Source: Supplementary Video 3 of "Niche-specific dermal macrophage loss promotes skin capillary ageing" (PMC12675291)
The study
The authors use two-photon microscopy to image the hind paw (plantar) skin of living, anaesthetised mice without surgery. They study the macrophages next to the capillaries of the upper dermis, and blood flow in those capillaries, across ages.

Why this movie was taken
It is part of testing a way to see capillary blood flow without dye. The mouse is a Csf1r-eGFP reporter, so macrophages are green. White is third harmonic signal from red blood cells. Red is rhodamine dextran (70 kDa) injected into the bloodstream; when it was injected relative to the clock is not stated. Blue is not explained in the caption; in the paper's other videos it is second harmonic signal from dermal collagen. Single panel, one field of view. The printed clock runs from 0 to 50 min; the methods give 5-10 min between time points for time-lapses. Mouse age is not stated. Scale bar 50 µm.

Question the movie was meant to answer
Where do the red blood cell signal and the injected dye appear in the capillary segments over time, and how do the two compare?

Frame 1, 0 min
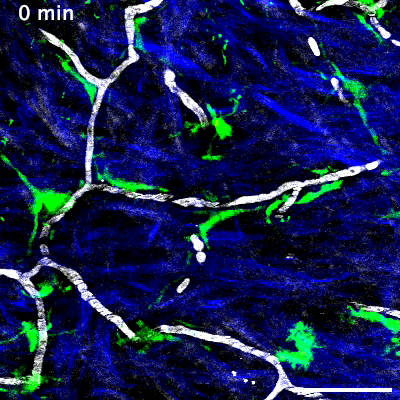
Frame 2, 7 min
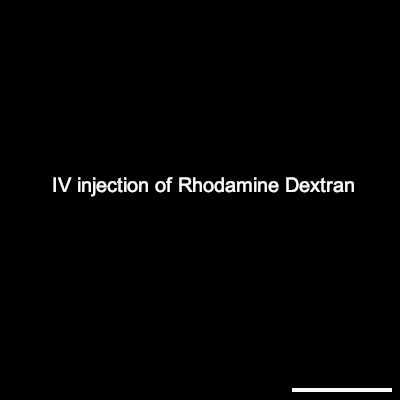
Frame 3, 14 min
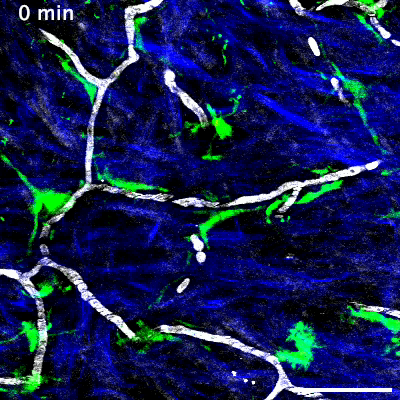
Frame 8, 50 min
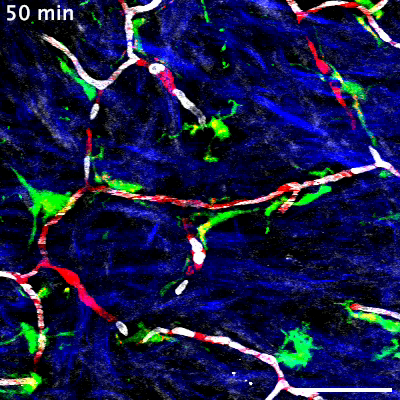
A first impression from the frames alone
A macrophage process spans the break between a dextran-filled tapering segment and a red cell stub that appears later. At 0 min this segment shows only two short red cell bodies, and the central capillary appears to end near the right edge of the field. At 50 min dextran outlines a beaded lumen that tapers toward that end, while the central capillary's end has become a fork with a red cell limb pointing back at the taper. A macrophage process lies along the remaining interval. The alignment suggests one capillary with an unfilled or very narrow stretch along the macrophage. Inference: refilling of a collapsed link, regression of a link, or an existing link that was unfilled at 0 min. Macrophages are known to bridge vessel tips in developing and injured vasculature, but this movie does not show them acting here.

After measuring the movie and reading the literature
A "broken" skin capillary is probably a plasma-filled link
In one mouse skin movie, a capillary that looked broken beside a macrophage is most likely a single existing vessel: injected dye lies on both sides of the gap in the first image after injection, 40 minutes before a red blood cell is caught in the side branch.

The question is whether a capillary in mouse paw skin is broken beside a macrophage, with a stub appearing later. The case is one link in one animal. It has no vessel-wall label and no depth stack, so continuity through the gap cannot be proved. What can be tested is when each part becomes visible.

The movie has six real time points: frame 2 is a title card and frame 3 repeats frame 1. At 0 min only red cells mark the vessels. A vessel holding plasma alone would be invisible, so this frame cannot show that the link was absent.

At 10 min, the first dyed frame, dextran fills a beaded, tapering segment and also the limb at the fork. The limb holds dextran in 4 of 5 dyed frames and red-cell signal in the fifth, at 50 min. The late "stub" is therefore a red cell in a branch that dye had already outlined for 40 min.

Across the remaining gap the evidence is mixed. The weakest 2.5 µm bin is above background at 10 min (0 of 3,000 random boxes as high) and 20 min (2 of 3,000), but at background in the other three dyed frames. Blur from the two ends is not excluded. The taper also fades from 127 to 55 while the bead above it goes only from 211 to 189. This allows narrowing; the bead is near display saturation and the last frame may sit at another depth, so it does not establish it.

The macrophage process runs beside the vessel, 4-6.5 µm from its axis. No action of the macrophage is seen.

Video 5 is the control: in one segment measured, red-cell coverage ranges from 72% to zero while the mTmG-labelled capillary stays continuous in 27 of 27 frames. Videos 1 and 4 show capillaries ending where they leave a plane. The paper's videos are typically 4-8 µm projections, so depth can also make a gap.

The paper prints this field in Extended Data Fig. 2a, with taper and limb nearly touching, counts a small dextran-only class in 2c, and notes obstructed segments in the caption. Fig. 1d and Extended Data Fig. 5 cover red-cell gaps and pruning. The nearest outside paper opened describes brain capillary stalls, some of which regress.

Judgement, by inference: a pre-existing, narrow or partly out-of-plane, plasma-filled link, about 80%; narrowing or regression about 10%; aligned separate vessels about 8%; new growth or guided reconnection about 2%. The first reader's option of an existing link unfilled with red cells at 0 min is the one supported. The late stub and the bridging process are not.

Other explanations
1. Link losing its lumen (narrowing or regression): about 10%. For: taper 127 to 55 while the bead goes 211 to 189. Against: a red cell in the limb at 50 min; bead values near saturation; possible depth change at 50 min. Not separable without a wall label.
2. Two separate vessels whose ends align in projection: about 8%. For: gap at background in 3 of 5 dyed frames. Against: aligned, tapering ends and weak signal between them at 10 and 20 min. Needs a z-stack.
3. New growth or macrophage-guided reconnection within 50 min: about 2%. Against: limb filled in the first dyed frame; process 4-6.5 µm to the side.
4. Collapsed link reopened around the injection: cannot be tested, since nothing marks the lumen or wall at 0 min; it would be a variant of the pre-existing link.
5. Drift or focus artefact alone: does not explain the limb in 4 of 5 dyed frames, but may shape the 50 min view.

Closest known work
Nearest: PMC12675291 (source, opened: passages and figures). Same field and link in Extended Data Fig. 2a, and stalled or red-cell-poor capillaries reported throughout. Left over: only the timing at one link (dye first, red cell 40 min later), which is a detail and not a new finding.
PMC9547063 (opened, passages): brain capillary stalls, mostly transient; 13% of stalls later regress, leaving a pericyte bridge without a lumen. Differs: brain, pericyte ablation, days to weeks, no macrophage.
PMC4961461 (opened, passages): dermal perivascular macrophages take up intravenous dextran (2 MDa, ear) within hours. Bears on the orange spots in this macrophage, not on the link.
PMC12340613, PMC8962364 (abstracts only): transient capillary stalls.
PMC10473701 (abstract only): preprint of the source.

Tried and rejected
Limb first appearing at 50 min: rejected. Process inside the gap: rejected. Drift as sole cause: rejected. Frame 3 as a second baseline: a duplicate. My own earlier statement that the gap fades just as the field does: withdrawn, since the taper loses about 57% and the bead about 11%, although bead saturation limits that comparison. Dextran uptake by this macrophage as a new finding: mean red in its mask rises 12, 15, 29, 39, 50, 63, but such uptake is known. Searches on macrophage bridging and string vessels found nothing closer.

